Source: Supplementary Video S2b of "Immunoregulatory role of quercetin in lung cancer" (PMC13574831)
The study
The authors treat human lung cancer cell lines, tumour-bearing mice and cultured lung slices with quercetin, a plant flavonoid, and examine cell number, gene and protein expression, oxidative stress, migration and immune readouts.

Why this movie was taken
It is one of three videos (S2a-c) of the wound healing (scratch) assay on A549 human lung adenocarcinoma cells in the quercetin group (50 µM); companion videos show A549 controls and the H520 squamous carcinoma line. Cells were seeded in a 24-well plate, grown for 24 h, treated with mitomycin C for 1 h, scratched with a 100 µl pipette tip and washed with PBS. Medium with quercetin was then added and imaging started immediately. Single-panel, label-free phase contrast view on a Keyence BZ-X800; there are no fluorescent markers. The cell-free band is the scratch, with the cell layer on both sides. One image every 20 min for 20 h (61 frames). No clock or scale bar is visible; magnification is not stated.

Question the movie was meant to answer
How do A549 cells at the edges of a scratch behave over 20 h in the presence of quercetin, and what happens to the gap?

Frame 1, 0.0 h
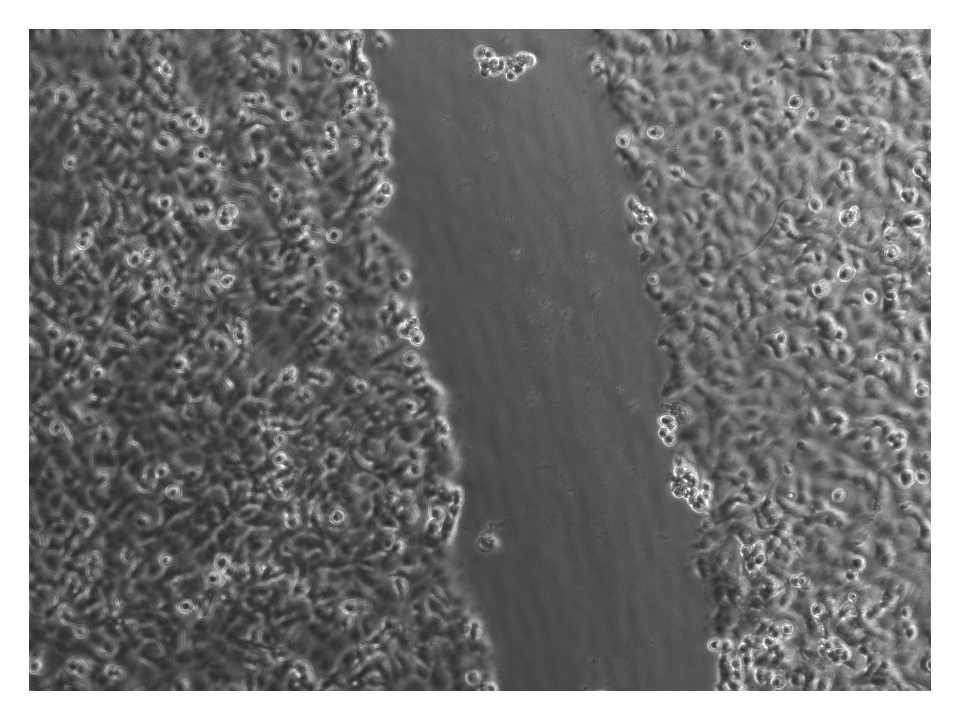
Two crowded sheets of A549 cells, a human lung adenocarcinoma line of alveolar epithelial character, face each other across a strip that a pipette tip has just stripped bare. Cells inside such a layer are held in check by their neighbours. In other epithelial wounds, cells at a new free edge polarise toward the space: Rac-driven actin pushes out lamellipodia, integrins grip the substrate, myosin pulls the cell body forward, and cell-cell contacts draw the rows behind along. Mitomycin C crosslinks DNA and limits division, so any closure should come mainly from migration and spreading. The experiment asks how far that response proceeds in 50 µM quercetin. This flavonoid binds PI3K in leukaemia cells (PMC8510450), but in A549 cells 30 min at 50 µM did not lower Akt or ERK phosphorylation (PMC4488803), so its route of action here is open; this movie alone, without its control, cannot isolate the drug's effect.

At this moment the cells have been wounded but have not yet visibly responded. The margins are ragged and steep, with no broad, thin lamellipodia reaching into the gap, and the clumps of round, refractile cells along them and in the gap were probably torn loose by the tip. Both sheets are dense and continuous behind the edge. Scattered rounded cells sit among or on them; they could be loosely attached, dying or mitotic, which phase contrast cannot settle here.

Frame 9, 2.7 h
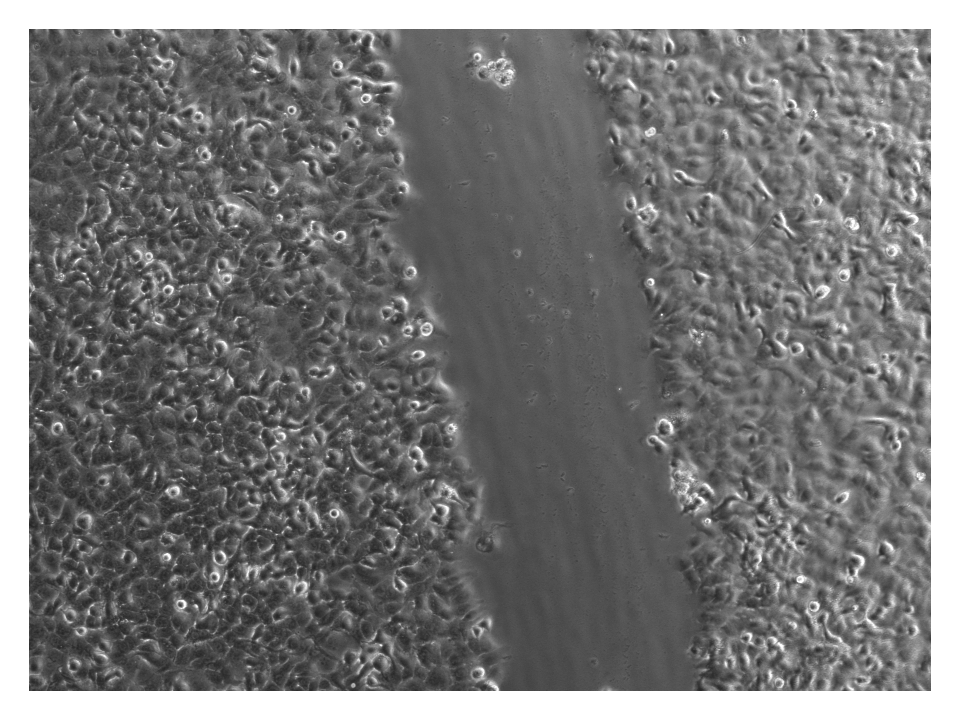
The A549 sheets have begun to close the wound: both margins have advanced and narrowed the gap by roughly a tenth, with the cells still moving as connected fronts. Most of that gain comes in the first 1.3 h or so. The left front has just reached a lone cell that was isolated in the gap. Edge cells now slope into thinner, blurred skirts, and the steep, lifted lip on the lower left margin is still raised at 1.3 h and flattens by about 2 h, its cells spreading onto bare ground. Early closure therefore probably combines re-spreading of cells the tip had peeled or compressed with the first actin-driven protrusion; lamellipodia are not clearly resolved here.

Behind the left edge, polygonal cell outlines emerge and fewer cells look round, consistent with cells settling flat onto the substrate, although a focus shift contributes and limits that reading. The clump in the gap stays rounded and does not spread, so it is not seeding closure. Early on in quercetin, then, these cells remain attached and motile; whether they are slowed needs the control.

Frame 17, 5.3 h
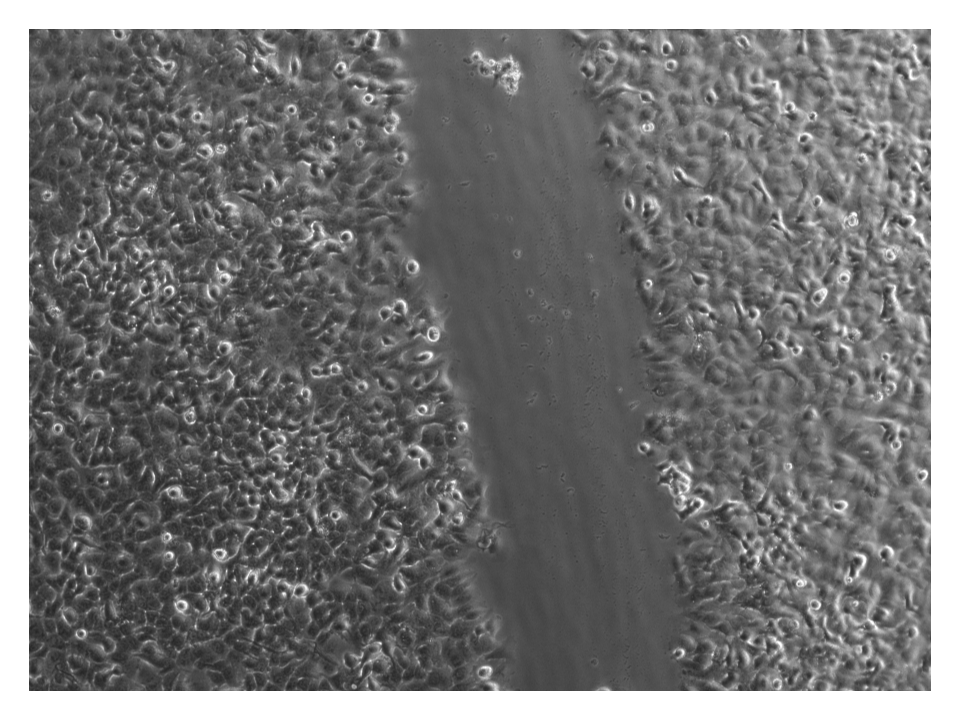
The A549 sheets have moved from settling after the scratch to sustained collective migration: both margins keep advancing at a slow, fairly even pace, removing about 7% of the original width in this interval against 10% in the one before. Marginal cells, and some just behind them, are now stretched toward the space, most clearly in fans along the lower right margin and as spindle-shaped cells on the left. That alignment suggests front-rear polarity, with Rac-driven protrusion and integrin traction probably pulling on neighbours through cell-cell contacts. The rounded clump on the right front is being absorbed rather than just carried: some of its cells flatten onto the substrate and become angular as the margin reaches past them. No cells spread into the gap alone, so the sheets remain cohesive. Re-spreading of peeled cells probably matters less now.

Within the left sheet, a smaller cell rounds up at about 4.3 h beside a large round cell that was there before and does not shrink, so this is not a division. The newcomer is already lumpy, and other beaded cells are appearing nearby. Rounding with a lumpy surface suggests an early death, although no marker reports it.

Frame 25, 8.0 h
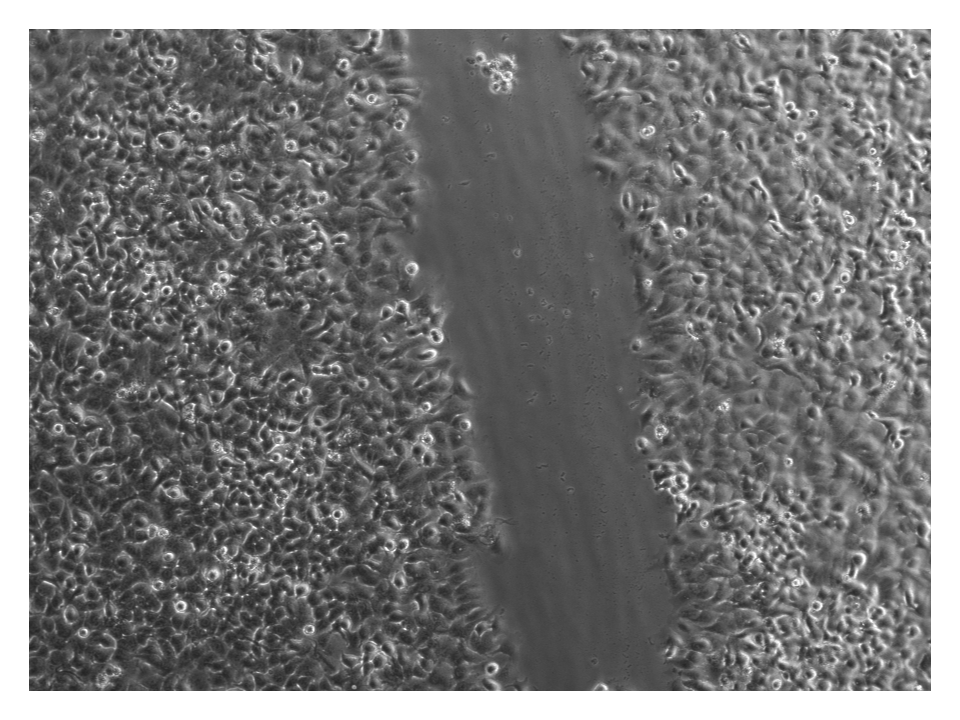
The A549 wound keeps closing at nearly the pace of the previous interval: the gap loses about 6% of its original width, and both fronts contribute, the lower right margin most and the left margin along its whole length. Marginal cells remain stretched toward the space, in clearer fans midway along both fronts, so polarity and net advance still go together. The margins stay cohesive, with no cell breaking away, which suggests that traction at the edge is still being passed to the rows behind.

Cells with lumpy, granular surfaces become more frequent from about 6.7 h, scattered through the left sheet and, by 8.0 h, present in the right sheet as well. One cell that had rounded up at 4.3 h turns into a cluster of beads and disperses by 8.0 h, while the large round cell beside it persists; a smooth, rounded cell elsewhere becomes knobbly around 7 h. This sequence of rounding, beading and break-up resembles apoptotic blebbing, though without a death marker, and with some focus change, it remains an inference. Two untreated A549 wounds filmed the same way develop similar cells, so quercetin is not needed to explain them; mitomycin or crowding could suffice. Because the change lies mainly behind the front, it need not affect advance yet.

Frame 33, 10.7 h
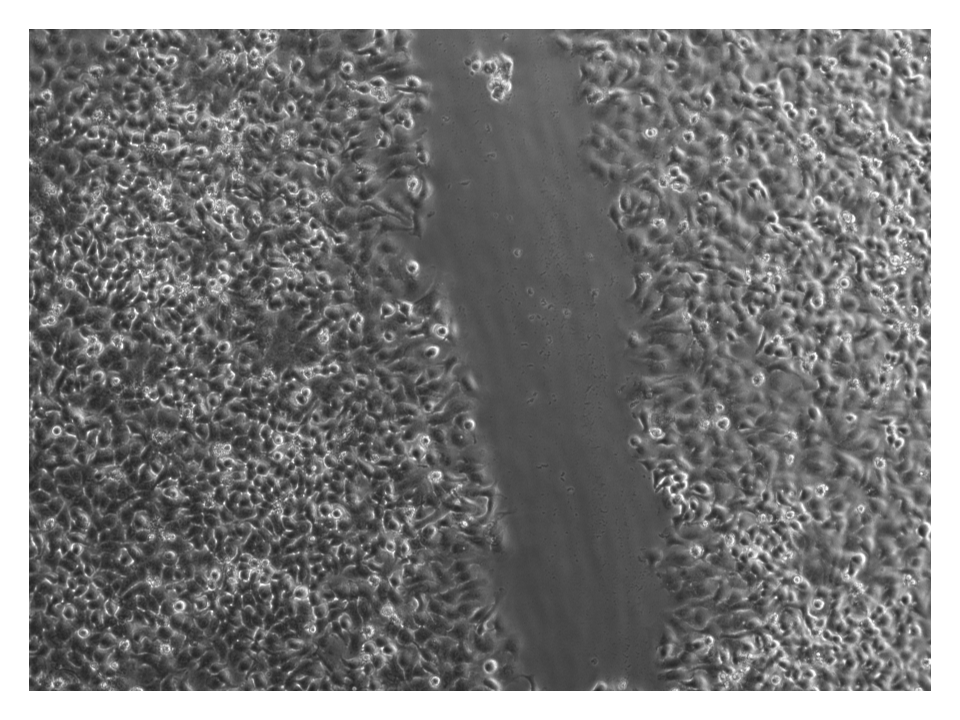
The A549 sheets keep migrating, but more slowly: the gap loses about 5% of its original width, with the left margin advancing most along its upper and lower stretches and the right margin along its lower one. The polarity of the edge cells is therefore still yielding net movement. Cells on both fronts are long and angled toward the space, with thin, flat extensions visible around a rounded cell on the left margin. That cell barely moves or spreads, so its flattened neighbours are probably crawling around it while integrin traction draws nearby rows along.

Granular, knobbly cells multiply through both sheets, with the steepest rise between about 8 and 9.3 h. In the right sheet they are now scattered from the far side to the margin, including a lumpy cell just behind the upper right edge, so this change is no longer mainly remote from the wound. Apoptotic blebbing and debris remain the likeliest reading, unproven without a death marker. The sheets nevertheless stay continuous, suggesting that any cell loss is scattered or quickly filled by neighbours.

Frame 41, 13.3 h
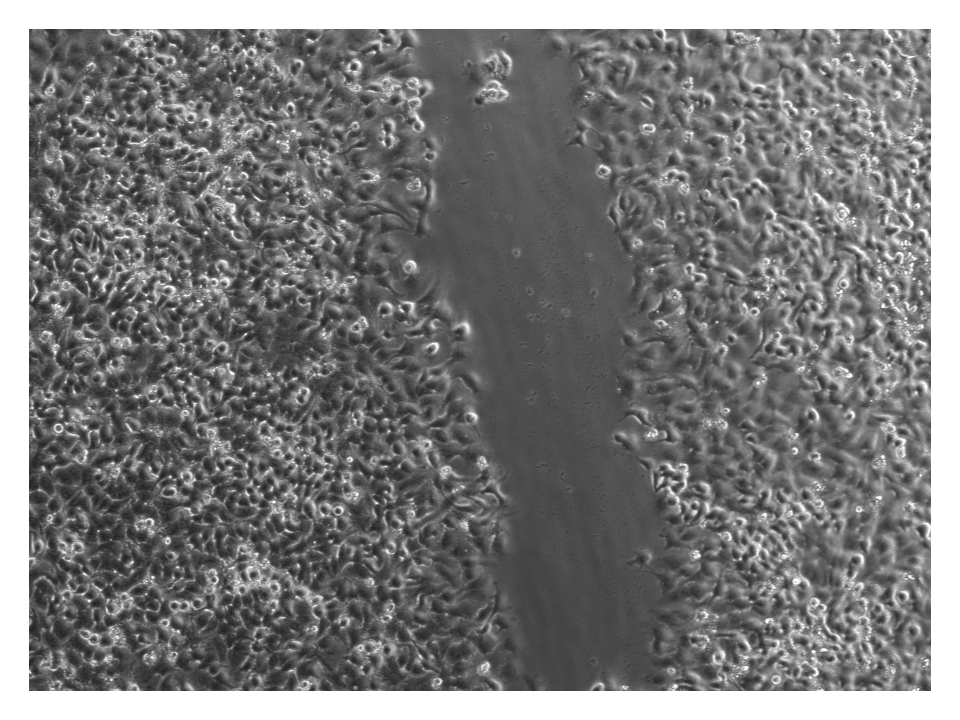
The A549 wound is still closing slowly, by about another 5% of its original width, and part of that advance now comes from individual edge cells rather than an even front. On the right margin, pointed cells poke ahead at three spots: near the top, beside the rounded clump midway down, and lower down, where a tapered cell is visible from about 12 h. They stay next to the sheet, so they may be leader-like cells, but followers are not clearly drawn along: just below the upper ones, a marginal cell that was flat at 12.7 h has rounded up with a lumpy surface by 13.3 h. On the left, a formerly rounded edge cell has spread and moved ahead of its neighbours, and a thin, arc-edged cell surrounds another rounded cell in a shallow bay, the clearest sign yet that spreading lamellae cover ground there. The lower left edge hardly moves.

The clump in the gap starts to attach: from about 12 h, thin, flat cell margins appear at its side and lower edge, so some of its cells are probably alive.

Granular cells keep accumulating in both sheets, and knobbly ones now sit just behind the lower left front. Scattered death remains probable, and may now cost the margin some motile cells. No large holes open, so surviving neighbours presumably spread to compensate.

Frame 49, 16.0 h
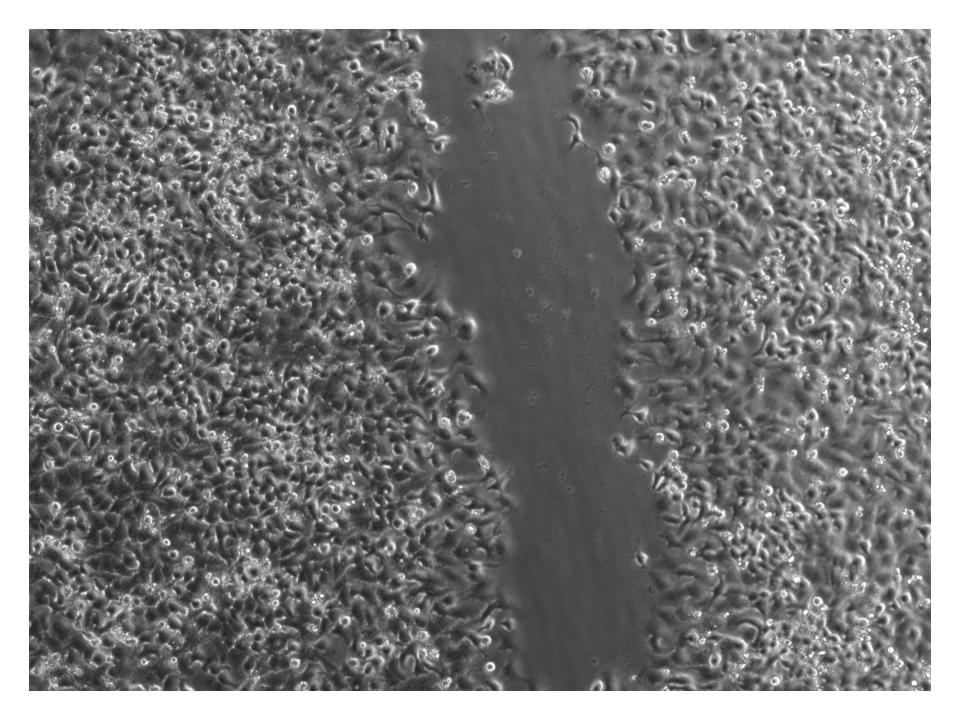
The A549 fronts slow again but do not yet stop: the gap loses about 4% of its original width, mostly at the upper left and lower right margins. The leader-like cells have not drawn the right sheet forward. The upper group proves to be two cells joined end to end, the outer one curved like a hook and the inner one tied to the margin by a thin strand. They hardly advance; instead neighbours behind them pull back or round up, a second one by about 15.3 h. The lower leader loses its taper and rounds up just ahead of the sheet, keeping fine processes, which suggests weakened adhesion or early death. Protrusion without neighbours following would explain motion with little net advance.

One small cell at the lower edge of the gap clump has moved off it and, by about 15.3 h, extends a thin process on the bare substrate, so it is probably alive and attached.

Granular, beaded cells remain numerous in both sheets and now reach the right margin itself. Probable apoptosis and debris thus affect the whole culture, as expected of a shared stress such as mitomycin C, crowding or drug. The layers stay broadly continuous, although a small smooth opening shows between the pointed cells and the clump on the right front.

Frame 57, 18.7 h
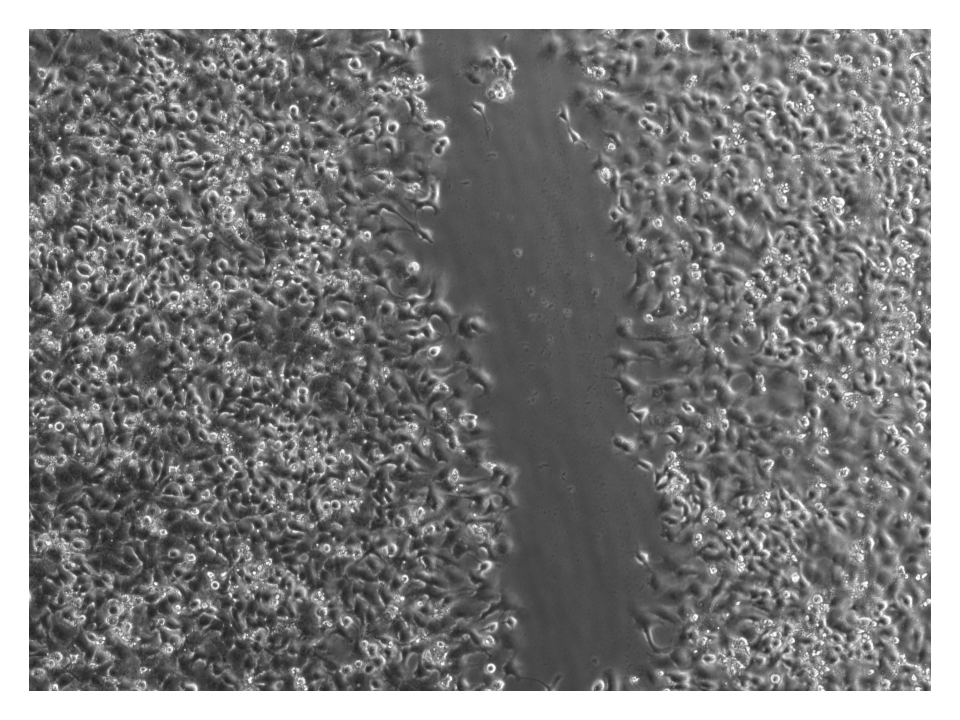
The A549 wound stops closing during this interval: the gap loses barely 2% more of its original width, and no further gain is measurable after about 18 h. The cells are still motile, however, so the stall reflects movement that does not become collective progress. The upper leader-like pair straightens into two spindle cells in a chain, and the strand still ties the inner one to the right sheet, but it is thin and stretched and pulls no followers. The lower leader, rounded at 16.0 h, again extends thin processes, one into the gap by 17.3 h and another back to the margin; this argues against my suggestion of early death and for a reversible loss of adhesion. The small cell below the gap clump remains elongated on the bare substrate, strengthening the case that it is alive and attached.

Smooth, round-bordered patches become clearer behind the right front. The one near its lower edge enlarges from about 16 h, framed by arched, stretched cells, and its interior comes to look almost as featureless as the bare gap. It is probably a small opening in the layer, though a very thin cell could look the same. Granular cells persist in both sheets. Probable loss of cells, with survivors stretched around the spaces, would weaken the coupling needed for a front to advance together.

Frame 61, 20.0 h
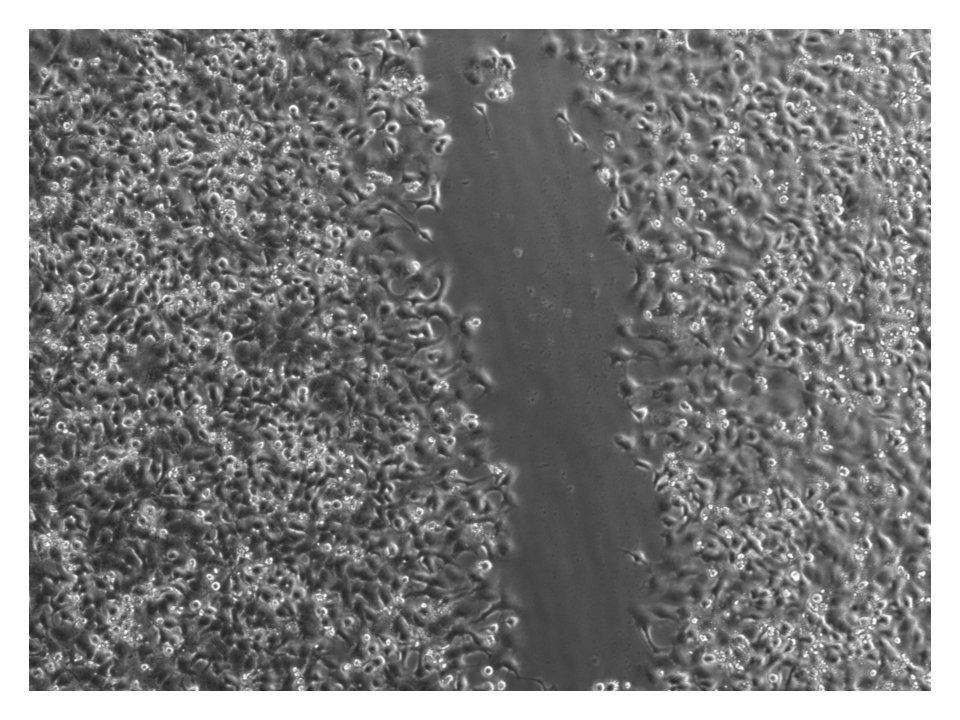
The A549 wound ends the 20 h recording open, with both fronts stalled: over this last interval neither sheet gains measurable ground. About 39% of the gap has closed, half of that by about 6.4 h and the rest at a steadily falling pace. Single cells still remodel. The lower leader-like cell lengthens its thin process into the gap while keeping its link to the margin, so its earlier rounding was indeed reversible. The upper pair stays spindle-shaped and tethered by its strand without drawing followers. On the left front, the edge cell that had moved ahead of its neighbours abruptly shows a round, beaded body at 19.3 h, more like the blebbing seen inside the sheets than simple loss of grip, though no marker confirms death.

Granular cells and debris persist among broad, flat cells in both sheets, consistent with survivors partly covering for lost neighbours. Motility therefore outlasts collective advance; weak coupling or poor traction could explain this. Cumulative death is less convincing as a sole cause, because an untreated A549 wound from the same series grows at least as many granular cells yet keeps closing to 20 h. Whether quercetin is responsible still needs matched replicates, since mitomycin C and crowding act here too.

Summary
Wounding gives A549 cells a free edge. In other epithelia, edge cells then polarise, protrude with actin, grip through integrins and pull followers through cell-cell contacts, which probably happens here too. Both sheets advanced as connected fronts from the first hour, early on probably helped by re-spreading of peeled cells. The gap was about 10% closed by 2.7 h, 17% by 5.3 h, 28% by 10.7 h and 37% by 16 h, then stopped at about 39% near 18 h. Half of the closure came by about 6.4 h, and the pace fell gradually rather than in one step.

Edge cells stretched toward the gap by 5.3 h. From about 12-13 h, individual leader-like cells stood ahead on the right, while neighbours behind them rounded up or pulled back, leaving strands and probably small openings. Granular, beaded cells appeared from about 4-5 h and multiplied in both sheets between about 7 and 10 h. This suggests scattered death, with survivors keeping the layers largely continuous.

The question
In quercetin, edge cells stay attached, polarise and migrate, but their collective advance decays and the gap remains open at 20 h. The movie answers this descriptive question clearly: the 0.0 and 5.3 h frames show the fastest advance, 10.7 h shows slower progress, and 18.7 and 20.0 h show the stall with edge cells still changing shape. It answers what quercetin does only partly. Measured the same way, three untreated A549 wounds closed by about 51, 54 and 33%, and the three quercetin wounds by about 35, 39 (this one) and 21%. That fits slower closure with quercetin, but the ranges overlap, starting widths and image quality differ, and there are only three of each. Granular cells, and edge cells standing apart, also occur without the drug. The mechanism is open: in A549, 30 min of 50 µM quercetin did not lower Akt or ERK phosphorylation (PMC4488803). Gap sizes are approximate because the margins are ragged.

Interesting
First, individual edge cells keep remodelling after the fronts stall, and the right front loosens into strands and smooth patches instead of gaining ground. Collective coupling or traction may fail before motility does. I am confident of the observation, but not of the cause. Single-cell tracking with E-cadherin, paxillin and actin labelling, plus traction force microscopy, against controls would test it.

Second, granular cells accumulate in both sheets over the same hours, yet no large holes persist. Untreated cells acquire them too, and one untreated wound keeps closing despite them, so they are neither specific to quercetin nor enough to stop a front. Apoptosis with compensatory spreading could explain them; confidence is moderate for death and low for compensation, because vacuolation, debris and focus changes are alternatives. Live annexin V, caspase-3/7 and membrane-integrity dyes, with and without quercetin and mitomycin C, would separate them.

Third, the lower leader-like cell rounds by 16.0 h, sends a process into the gap again by 17.3 h and lengthens it by 20.0 h while staying linked to the margin. This could be reversible adhesion loss rather than commitment to death. I am fairly sure of the sequence but it is one cell. Paxillin-GFP imaging with a caspase reporter, across many edge cells, would show how common it is.

